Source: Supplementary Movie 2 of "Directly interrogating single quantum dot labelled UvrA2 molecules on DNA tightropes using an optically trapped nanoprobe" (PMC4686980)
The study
The authors build a triangular polymer (SU8) nanoprobe, hold it with three optical traps, and use its fine tip to touch single DNA strands ("tightropes") suspended between surface-bound beads, with or without the bacterial DNA repair protein UvrA2. It is an in vitro assay; there are no cells.

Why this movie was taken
It is a control on DNA not decorated with UvrA2, in which the probe is used to push a tightrope at right angles to its length. Single-panel greyscale fluorescence (oblique angle, 476 nm excitation). The DNA is bacteriophage lambda DNA, tandemly ligated, stained with YOYO-1; the probe is visible because SU8 fluoresces. The probe has three cylinders, each 4 µm across with centres 6.8 µm apart, and a 2 µm long tip on one of them. Tightropes are strung between 5 µm silica beads. The sample is moved by the microscope stage. Frame interval and scale bar are not given.

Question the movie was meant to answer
How do the DNA tightrope and the trapped probe each behave when the tip is pushed against the DNA?

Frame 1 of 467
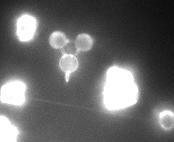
The system is a single span of double-stranded lambda DNA, ligated end to end and held by bead-bound ends above the surface, facing a trapped polymer probe that acts as a force sensor. YOYO-1 slides between the base pairs and fluoresces, so the faint line is the DNA itself; in optical-tweezers work the dye lengthens the helix without measurably changing its bending stiffness [PMC4557362], though reports on stiffness differ [PMC6401831]. DNA behaves as an entropic spring: slack DNA coils and fluctuates, while DNA pulled close to its contour length resists further extension steeply. A sideways push should therefore bend the tightrope into a V and raise its tension, while the reaction force shifts or turns the probe in its traps. Without UvrA2, any response reflects the DNA, its anchors and the traps, not the repair protein.

At present the two are apart. The tightrope runs straight, with no kink or visible sag, which suggests it is already extended and under some tension. The probe's tip points almost perpendicularly at it, about 6 µm short, judging from the 6.8 µm cylinder spacing. The DNA starts at the left bead and fades into the glare of the large bead cluster; its line could continue to the far-right bead, so its second anchor is uncertain. This is the unloaded reference state for both springs.

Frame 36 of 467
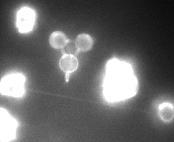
The stage is now carrying the DNA toward the probe, and neither spring is loaded yet. After a stationary start, the tightrope and all its beads begin moving together between frames 13 and 19. They advance fairly steadily by about 2 µm, leaving roughly 4 µm between the DNA and the tip.

The DNA keeps its slope and stays straight, as expected when its anchors and the surrounding fluid travel together and exert almost no drag on it. The fluid should, however, drag on the probe, which is held still by the traps. The probe neither shifts nor turns visibly, so the traps outweigh that drag at this speed. Any later probe displacement at this speed would therefore point to contact force.

A faint continuation of the line beyond the large bead cluster, in line with the main span, strengthens the case that the DNA reaches the far-right bead. It may still touch the cluster's edge, which would shorten the free span.

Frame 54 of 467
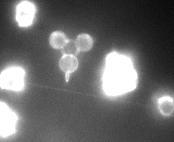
The tightrope and probe are still mechanically separate, and the stage has closed about half of the remaining gap. The DNA and its beads advance together by another 1.6 µm or so at a steady pace, leaving the strand roughly 2 µm from the tip.

At this range the DNA could feel the probe only through the fluid. Charge repulsion between DNA and polymer is normally screened within nanometres in salt buffer, but the stationary probe should slow the liquid around it over distances comparable to its own size, holding back the nearest DNA slightly. The strand shows no bow opposite the tip and keeps its slope, so its tension probably outweighs that weak drag, although a sub-resolution bend would be missed.

The probe also keeps its position and orientation, so its traps still hold it against the flow. This makes the unloaded baseline more secure: a V-shaped kink at the tip would mark real contact.

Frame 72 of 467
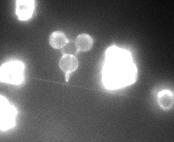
The DNA is now close to contact with the tip but is not yet visibly loaded. The stage has carried the strand and its anchors another 1.5 µm or so at a steady pace, leaving roughly half a micrometre to a micrometre between the DNA and the blurred end of the tip. The strand still crosses in front of the tip as a straight line with no V, and the probe has neither retreated nor turned in its traps.

At this range, the DNA's own thermal motion begins to matter. A span of a few tens of micrometres held at one to ten piconewtons should wander sideways by only about 0.05–0.2 µm at its middle, and more if it is slacker, so brief touches could soon precede a sustained push but are unlikely to bridge this gap yet. Whether contact comes also depends on height: if tip and strand lie at different levels, the DNA would pass above or below the tip without bending.

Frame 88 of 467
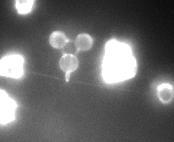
The tip is now pressing on the DNA, and both springs have begun to yield. The stage has carried the anchors about 1.6 µm further, but the DNA beside the tip has advanced only about 1 µm. A very shallow V has formed, steeper on the left of the tip and flatter on the right. The probe has also started to give way: from about frame 81 it moves back in its traps, by roughly 0.1 µm so far, with perhaps a quarter of a degree of turn. Hydrodynamic drag would give a broader bow and would have displaced the probe earlier, so this is contact, and the DNA is evidently at the tip's height rather than passing above or below it.

The DNA gives way more than the probe because a sideways push on a nearly straight strand is resisted only by the small component of its tension along the push. A dent of roughly half a micrometre lengthens the span by only about 0.1%, so tension should hardly have risen yet. The authors' supplement reports about 3.4 pN for a full push with a trapped nanoprobe, so the reaction now is probably below 1 pN. The visible segment beyond the cluster further supports the far-right bead as anchor.

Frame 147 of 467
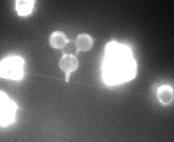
The DNA and the probe have gone through a loading cycle, and both appear to recover elastically. The stage carried the anchors about 2.1 µm further, turned around near frames 110–114 without a real stop, then backed away to roughly 0.4 µm behind where the interval began. At peak load the strand formed a clear V about 2.3 µm deep at the tip; now it runs nearly straight again. That argues against breakage or slipping at the anchors.

The V was about twice as steep on the left as on the right, as expected if the left anchor is about half as far from the tip as the far-right bead. Together with the strand passing clear of the cluster, this strongly supports that bead as the second anchor.

The probe retreated by about 0.4 µm at the peak, with a slight sideways shift and perhaps half a degree of turn, and is now almost back. Its retreat depends on how far the strand is dented, about 0.15 µm per micrometre, and is the same whether the stage is advancing or withdrawing. Flow would reverse with the stage, so DNA tension is the cause. If the supplement's 3.4 pN applies here, the angles of the two arms imply a tension of roughly 10–15 pN. No reverse bend is visible, so sticking is not evident, though separation is not yet resolved.

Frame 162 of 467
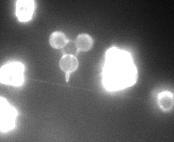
The DNA has now separated from the tip, completing the release that was unresolved before. As the stage carries the anchors about 1.5 µm further back at a steady pace, the strand moves with them and crosses in front of the tip as a nearly straight line, leaving a gap of roughly 1 µm.

If DNA had stayed bound to the polymer, the tip would have held back the strand at that point, making a reverse V and pulling the probe toward the DNA. Neither is visible: the strand keeps its slope, and the probe keeps its position and orientation. Fluid drag should pull the probe the same way, so its stillness argues against any large net force. A weak bond that broke between frames, or produced a bend below resolution, could be missed.

The strand shows no obvious new slack, supporting elastic recovery with both anchors holding. Bare DNA therefore appears to contact this tip reversibly, the baseline needed for interpreting any UvrA2-dependent attachment.

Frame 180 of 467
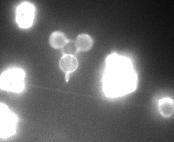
The DNA is riding back with its anchors as a free strand, with no sign of a lasting change from the push. The stage retreats steadily by another 1.6 µm or so, and the DNA opposite the tip moves by about the same amount, widening the gap to roughly 2.5 µm. A surviving tether would hold the strand back and grow steeper as the gap opened, yet the DNA stays straight at the same slope and the probe stays put. This further weakens the idea of a weak bond hidden by resolution.

With the far-right bead as anchor, the span is near 35 µm, so thermal wandering should be only about 0.05 µm at 10 pN and 0.2 µm at 1 pN. Much lower tension should blur the strand's middle noticeably, which is not evident, although modest slippage could go unseen. Light-induced cleavage of YOYO-1-stained DNA is a known problem, worse for tethered strands [PMC6401831], but this one remains unbroken, so it could be pushed again.

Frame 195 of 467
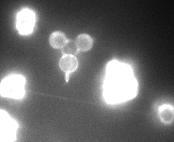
The DNA and probe are still uncoupled and, as far as this image can tell, are back in the state they were in before the push. The stage retreats steadily by another 1.7 µm or so, and the unbroken strand moves back by the same amount as its anchor beads. It is straight and at its original slope, now about 4 µm from the tip. This is roughly the separation seen during the approach at frame 36, so the DNA shows no visible hysteresis: a lasting bend or large loss of tension is unlikely, though a small anchor slip would not show.

The probe adds a useful test. Fluid now drags on it in the opposite direction at a similar speed per frame, yet it sits within a few hundredths of a micrometre of where it did during the approach. Flow therefore displaces it far less than contact did, which strengthens the reading that its 0.4 µm retreat at peak load came from DNA tension.

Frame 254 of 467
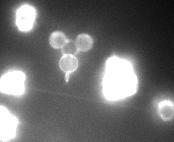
The DNA has gone from withdrawal to the start of a second approach, still as a free strand. The stage carries it back another 1.6 µm or so, rests around frames 209–226 with the strand nearly 6 µm from the tip, close to the starting gap, then reverses and brings it to a little over 3 µm. The line stays unbroken and essentially straight throughout, so neither the first push nor the continued illumination of YOYO-1 has visibly cut or slackened it.

The turnaround also tests the probe with fluid moving away, at rest and moving toward it. The probe keeps its place and angle in all three, so flow at these speeds leaves no resolvable displacement.

The return runs at about the speed of the first approach, making this close to a repeat experiment. As long as the strand is straight and anchored, bending should begin at about the same stage position, because the positions of the anchors and tip largely set its shape. A loss of tension would show better as a smaller probe retreat for the same dent.

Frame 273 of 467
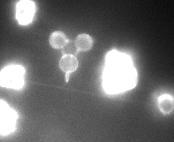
The DNA is still a free strand on its second approach, with neither the strand nor the probe visibly loaded. The stage carries it and its anchors forward about 1.6 µm, at nearly the speed of the first approach, leaving roughly 1.7 µm to the tip. The strand keeps its slope and shows no bow, and the probe stays put, much as at a similar gap before the first push.

Thermal tension keeps even a slightly slacker strand straight on average, so straightness alone says little about a small anchor slip. The first 2.3 µm dent would have lengthened a 35 µm span by only about 0.3 µm, or just under 1%, so slippage on that scale would be hard to see here. It should instead lower the tension at a given dent, which the probe would report once contact is made.

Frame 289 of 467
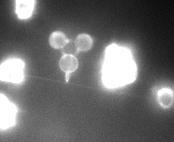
The DNA has returned to the edge of contact, and neither the strand nor the probe is visibly loaded. The stage carries the strand and its anchors forward another 1.6 µm or so at a steady pace, leaving perhaps 0.3 µm to the blurred end of the tip. A light touch cannot be excluded at this blur. The DNA keeps its slope with no clear V, and the probe holds its position and angle, much as on the first approach at frame 72.

The straight line also argues against strong attraction between bare DNA and the tip, which could draw the strand forward into a reverse bend just before contact. A touch would load the probe very little: during the first push it gave way by only about 0.15 µm for each micrometre of dent. A 0.1 µm dent would therefore move it by about 15 nm, so an unmoved probe makes firm contact unlikely but does not rule out a graze.

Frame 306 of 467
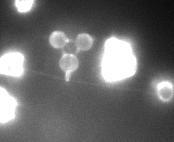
The DNA is under load again: the tip is holding the strand back while its anchors keep advancing, so the second push reproduces the first. The beads move about 1.7 µm at a steady pace, but the DNA beside the tip advances only about 0.7 µm. A dent of roughly 1 µm has grown into a shallow V, steeper on the short left arm than on the right. That is the same asymmetry as before, as expected if both anchors have held and the tip presses at nearly the same point.

This dent should lengthen the span by less than 0.1 µm, or about 0.2%, so tension has probably changed little. The sideways force grows mainly because the two arms tilt further from straight.

The probe has retreated by about 0.15 µm, essentially what it did at the same stage position in the first push. The same retreat for the same dent means the strand has not measurably lost tension. Scaling from the supplement's 3.4 pN for a full push, the force now is probably a little over 1 pN.

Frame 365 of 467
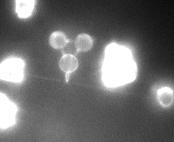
The DNA has gone through a second loading cycle that repeats the first, and has recovered again without breaking. The stage carried its anchors about 1.7 µm further, turned around near frames 324–328 at the same position as before, then withdrew steadily to about 1.4 µm behind where the interval began. At peak the V was again about 2.3 µm deep; now the strand is nearly straight and level with the tip, so a light touch or unresolved bond remains possible.

A 2.3 µm dent should lengthen the span by about 0.3 µm, just under 1%. For DNA already at around 10 pN, that probably raises tension by only a quarter or so, so tilting of the arms supplies most of the sideways force.

The probe answered with the same retreat as in the first push, about 0.4 µm, and has been back at its unloaded position since about frame 362. For both pushes, loading and unloading follow the same relation between dent and retreat. That is what an elastic strand acting on a trap spring predicts, and it argues against tension loss, anchor slip or sticking. The probe image dims and softens near peak load in both pushes and sharpens as load comes off, possibly because the push tilts it slightly, so a small part of the apparent retreat could be tilt.

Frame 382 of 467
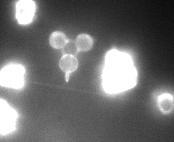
The DNA has come cleanly off the tip a second time, so the repeat push did not leave a lasting bond either. As the stage draws the anchors back steadily by about 1.6 µm, the strand moves with them. It crosses in front of the tip unbroken and nearly straight, roughly 1.6 µm away, which settles the light touch or unresolved bond I left open.

The probe makes this a sensitive test. A surviving attachment would bend the strand by as much as this gap the other way, pulling with perhaps 2 pN if the supplement's force applies, and dragging the probe some 0.2–0.3 µm toward the DNA. In other systems many noncovalent bonds outlast such a pull. Yet there is no reverse V, and the cylinders keep their place to within a few hundredths of a micrometre. Any DNA–polymer bond was therefore probably absent or very short-lived.

The tip has stayed fairly sharp since the load came off, which fits a small tilt or height change under load, though glare from the nearby beads also changes with stage position.

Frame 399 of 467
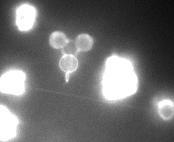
The DNA is being withdrawn as a free, intact strand, and two pushes have left no visible lasting change in it. The stage carries its anchors back another 1.6 µm or so at a steady pace. The strand opposite the tip moves by about the same amount, staying straight at its usual slope and opening the gap to a little over 3 µm.

This full recovery fits a push that only tilted and slightly extended the molecule. In other single-molecule work, double-stranded DNA overstretches at roughly 65 pN, and bound YOYO-1 replaces that plateau with a steady rise in force [PMC4557362]. The tension inferred here, around 10–15 pN, is several times smaller, so lasting damage to the helix would not be expected. Slight anchor slip, or a change in tension too small to make the strand visibly slack, remains possible.

The probe keeps its place and angle, so the traps have restored their unloaded balance.

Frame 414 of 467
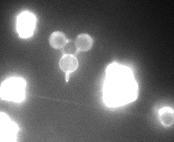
The DNA is still intact and under tension as the stage carries it back toward its starting distance. The strand and its anchors move another 1.7–1.8 µm or so at a steady pace. The gap to the tip opens to about 5 µm, without a bow or a clear change of slope.

The strand's right half looks faint in this single frame, but its average brightness over the neighbouring frames is much as before and the segment beyond the cluster is still present, so this is image noise rather than a change in the DNA. Breakage is excluded on the same grounds: entropic elasticity would quickly recoil a cut strand toward its anchors, whereas the line still runs straight across to the far side of the cluster.

The probe keeps its place and angle, as in the earlier unloaded withdrawal. Two pushes have therefore left neither spring visibly altered, though a small loss of tension would not show.

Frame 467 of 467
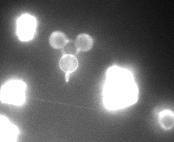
The DNA ends the movie as an intact, unloaded span. The stage draws it back another 0.8 µm or so, stopping by about frame 423, and the strand then rests roughly 6 µm from the tip, matching the starting gap. It runs straight at its usual slope and can be followed to the cluster's edge. Its brightness is at most 10–15% below the start, so any bleaching or loss of YOYO-1 is slight.

The probe sits at the same place and angle after the flow stops, which again suggests that drag barely displaced it.

Two pushes thus gave the same result: the tensioned DNA bent into a V about 2.3 µm deep, the softly trapped probe retreated by about 0.4 µm, and both recovered along the same path with no visible sticking. Persistent attachment on UvrA2-decorated DNA would therefore stand out. The images alone give displacements, not forces: those I quote lean on the supplement's reported 3.4 pN, because the trap stiffness is not shown here.

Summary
Two coupled springs are at work: YOYO-1-stained lambda DNA held by bead-bound ends, and a polymer probe in optical traps. A sideways push tilts the DNA's two arms, so part of their tension acts back on the probe. The frame interval is unknown, so times are frames; lengths use the 6.8 µm cylinder spacing.

At frame 1 the DNA is straight and about 6 µm from the tip. The stage starts carrying it forward between frames 13 and 19. Contact begins around frames 80–82, and the V is about 2.3 µm deep at the turnaround near 110–114, when the probe has retreated about 0.4 µm. Load is gone by about 150 and the strand is clearly free at 162. After resting around frames 209–226, it makes a second approach, touches around 296, peaks near 324–328 with the same dent and the same retreat, and is unloaded again by about 362. It is clear of the tip by 382 and intact at 467. Neither spring shows a lasting change.

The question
The movie answers clearly for displacement, but only indirectly for force. Pushed at the tip, the DNA yields into a V that deepens as its anchors advance, then straightens and comes away without visible sticking or breakage. The probe retreats along the push by about 0.15 µm for each micrometre of dent, with a slight sideways shift and perhaps half a degree of turn, and returns. At equal stage positions its retreat is the same on loading and unloading and in both pushes, so the response is elastic and repeatable. Frame 88 shows the first shallow V; the peaks fall near 112 and 326, and release is seen by 162 and 382. The authors' supplement, which cites this movie, reports about 2.7 µm of deflection, 0.21 µm of probe displacement and 3.4 pN on a 27 µm tightrope. The deflection is similar, but the retreat measured from these images is nearly twice theirs and the span longer, so scale or tracking differences remain and my micrometre values are approximate.

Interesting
First, the V is about twice as steep on the left, and DNA is visible beyond the bead cluster. The far-right bead is therefore probably the second anchor, giving a span near 35 µm (fairly confident). Pushing at several positions should change the steepness ratio predictably.

Second, probe retreat begins and ends with DNA contact, whereas unloaded flow in either direction causes none that is resolvable. If the reported 3.4 pN applies, the angles of the two arms imply roughly 10–15 pN of tension, well above what a barely extended strand would carry (moderately confident). The retreat stays nearly proportional to the dent, rising slightly faster only at the peak, as expected if tension changes little. The probe also dims and softens at both peaks, so a small tilt may contribute. Trap stiffness and stage position for each frame would test this.

Third, bare stained DNA twice leaves the polymer with no reverse V and no pull on the probe. This suggests little or no adhesion, perhaps because both surfaces are negatively charged (confident about no persistent bond; the cause is a guess). Varying salt, contact time and YOYO-1 concentration, with faster imaging, could reveal brief bonds.

